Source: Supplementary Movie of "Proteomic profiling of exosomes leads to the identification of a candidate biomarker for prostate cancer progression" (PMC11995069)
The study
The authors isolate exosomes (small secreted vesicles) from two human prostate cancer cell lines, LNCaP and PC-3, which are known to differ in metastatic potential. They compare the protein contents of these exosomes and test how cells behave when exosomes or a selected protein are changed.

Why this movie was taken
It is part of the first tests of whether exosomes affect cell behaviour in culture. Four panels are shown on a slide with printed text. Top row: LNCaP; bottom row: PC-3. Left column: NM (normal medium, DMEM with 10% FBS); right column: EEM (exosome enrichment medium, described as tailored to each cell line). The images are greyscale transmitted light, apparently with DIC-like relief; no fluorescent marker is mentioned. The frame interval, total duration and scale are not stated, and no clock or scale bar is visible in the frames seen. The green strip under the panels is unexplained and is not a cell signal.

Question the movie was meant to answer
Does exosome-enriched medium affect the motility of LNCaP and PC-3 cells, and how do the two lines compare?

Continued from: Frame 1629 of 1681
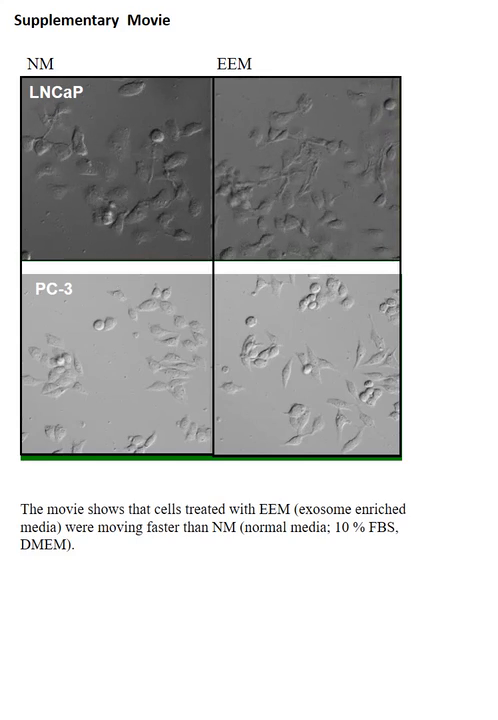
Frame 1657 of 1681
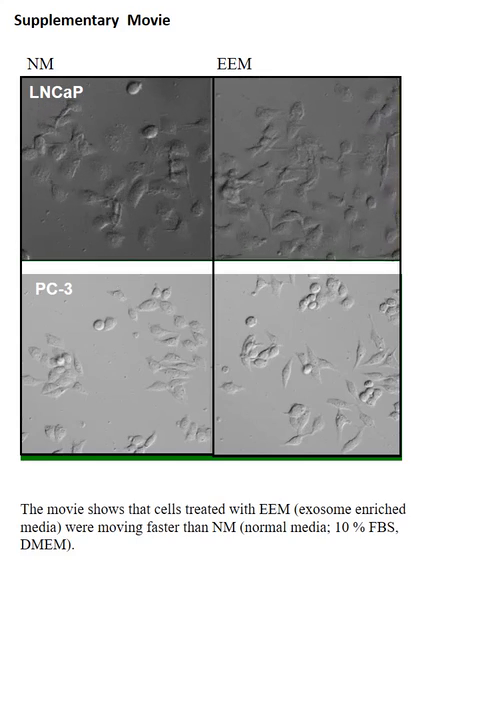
LNCaP cells in normal medium are regaining adhesion where they had rounded, while others lose it. The lobed lower cell narrows, briefly looks like two stacked bodies, then gives way to a flatter, upright shape. That recovery argues against death and fits late cytokinesis or reversible blebbing. The compact cell stays undivided as its long process fades, leaving short projections at its base, so the rear probably released again. Its neighbours round into a row, then flatten late on as a thin strand reaches outward. A cell at the upper edge steadily rounds up, perhaps entering mitosis, and side cells stack into a ladder-like column.

In EEM, the bridge from the side group breaks up midway, but fine straight strands soon cross the central cells and a long spindle reappears on the far side. The round cell at the far upper edge gives way to a clear touching pair, confirming division. The upper cell, fixed since the LNCaP clip began, now starts to move: soon after the spindle-shaped neighbour attached, it shifts by about half its diameter toward the other cells. The attached process may be pulling it, or contact may have switched on its own crawling.

Contact turnover in both media leaves faster EEM movement unproven; PC-3 clips remain stopped.

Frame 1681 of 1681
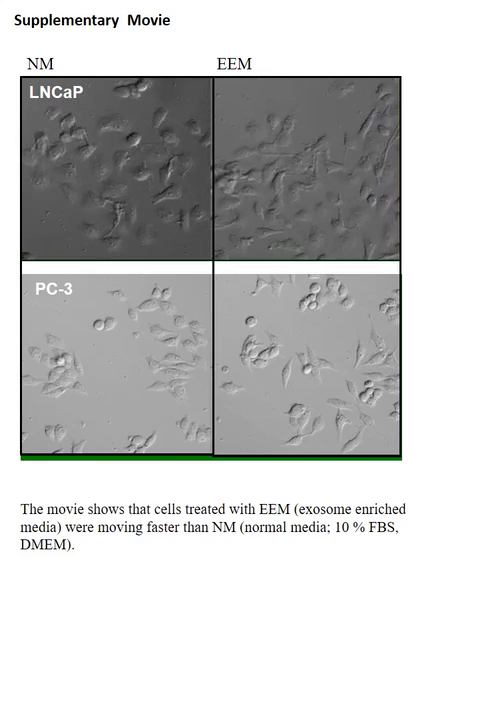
LNCaP cells in normal medium complete one more division. The round cell at the upper edge soon gives way to a touching pair, confirming the suspected mitosis, and the daughters then become lobed and begin to flatten as adhesions probably re-form. The compact cell turns briefly oval but stays round and undivided, far longer than its dividing neighbour did, so it may be arrested in mitosis or simply unable to adhere. The ladder-like column loosens early into separate elongated cells, and the recovered lower cell lies within a narrow, branched strand, further evidence against its death.

In EEM, strands lengthen across the central cells and a straight one persists to the end, while a long diagonal process below them forms and is then lost. Actin protrusion and myosin-driven retraction probably keep alternating along shared contacts. The upper cell is now clearly mobile: it elongates, trails a fine fibre behind and moves more than a cell diameter to join the group, so its long immobility was not permanent damage.

PC-3 clips remain stopped. Overall, the movie shows earlier spreading of PC-3 and more sustained elongation of LNCaP in EEM, but cells of both lines divide in both media, and tracked displacements are about equal. Faster EEM movement is thus not supported, and an exosome cause would need matched density and vesicle-depleted controls; without a known frame interval, the lines' speeds cannot be compared.

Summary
Both prostate cancer lines turn adhesion into movement by balancing actin protrusion and integrin grip against myosin contraction and cell–cell contact; this machinery is inferred, not imaged. The clips run one line at a time: PC-3 until about frame 841, then LNCaP until 1681.

PC-3 cells began mostly round. In EEM many flattened by frame 213 and were polarised by 425; normal-medium cells had largely caught up by 841. Some EEM cells elongated almost in place, while others re-clustered.

LNCaP cells first remodelled their edges (845). In EEM a crowded group spread by 961 and formed an interwoven network by 1137, which repeatedly lost and renewed its strands (1397–1681); crowding there grew through division and cells entering the field. A separate EEM pair rotated about two turns in one direction (895–1063), until one partner rounded to divide. Normal-medium cells stayed compact longer, but also flattened, dispersed and drew out tethers (1213–1449).

Cells of both lines rounded and gave touching pairs in both media, consistent with mitosis, from the first interval of each clip onward. A burst by 1501 involved LNCaP cells in both media. Daughters often re-spread, so division also changed shape and position.

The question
The movie answers partly. EEM is associated with altered cell behaviour: PC-3 cells spread and polarise earlier (frames 213–425), and LNCaP cells sustain more elongation and linkage (1137–1681). Faster movement, as captioned, is not supported. Automatically tracked PC-3 cells moved a median of about a tenth of a cell diameter per 15 frames in both media; LNCaP cells moved about a fifth (EEM) and a quarter (normal medium) at first, then about two-fifths in both (to 1075). Later crowded LNCaP frames were not tracked. Several LNCaP cells stayed round for about 30 frames before dividing in each medium, so the two clips probably run at similar tempo, though some cells took longer. PC-3 cells reach spindle shapes as mostly separate cells, LNCaP as a reversible network, but the lines' speeds cannot be compared without a frame interval and scale. An exosome cause is unproven, because density and other medium components may differ, and serum in normal medium also carries vesicles. It is plausible: in other work, blocking integrin α3 on LNCaP or PC-3 exosomes reduced migration of non-cancerous prostate cells (PMC3873120). It would need replicate tracking, matched density and vesicle-depleted EEM.

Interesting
LNCaP cells in EEM develop long, thin processes. In other work, serum withdrawal raises neuroendocrine markers in LNCaP over days, peaking at six (PMC5023108). Here processes appear within about 160 frames, only a few rounded mitotic phases, come and go, and also appear in normal medium. Rapid adhesion change is therefore likelier than a fate switch. Androgen add-back, purified exosomes and staining for neuron-specific enolase would test it.

LNCaP tethers outlast separation, and neighbours' processes still reach rounded cells before they divide in both media (1501). They could be retraction fibres, or nanotubes that pass cargo independently of exosomes. The tethers are clear; transfer is a guess. Labelled actin and membrane, with dye exchange between differently labelled cells, would test it.

One isolated LNCaP cell in EEM stays fixed for over 750 frames, then, soon after a neighbour links to it (by 1629), moves more than one and a half cell diameters toward the group by 1681. Contact may switch on motility, or the neighbour may simply pull it. The order of events is clear but rests on one cell. Severing such links, or blocking cadherins, while measuring traction would test it.

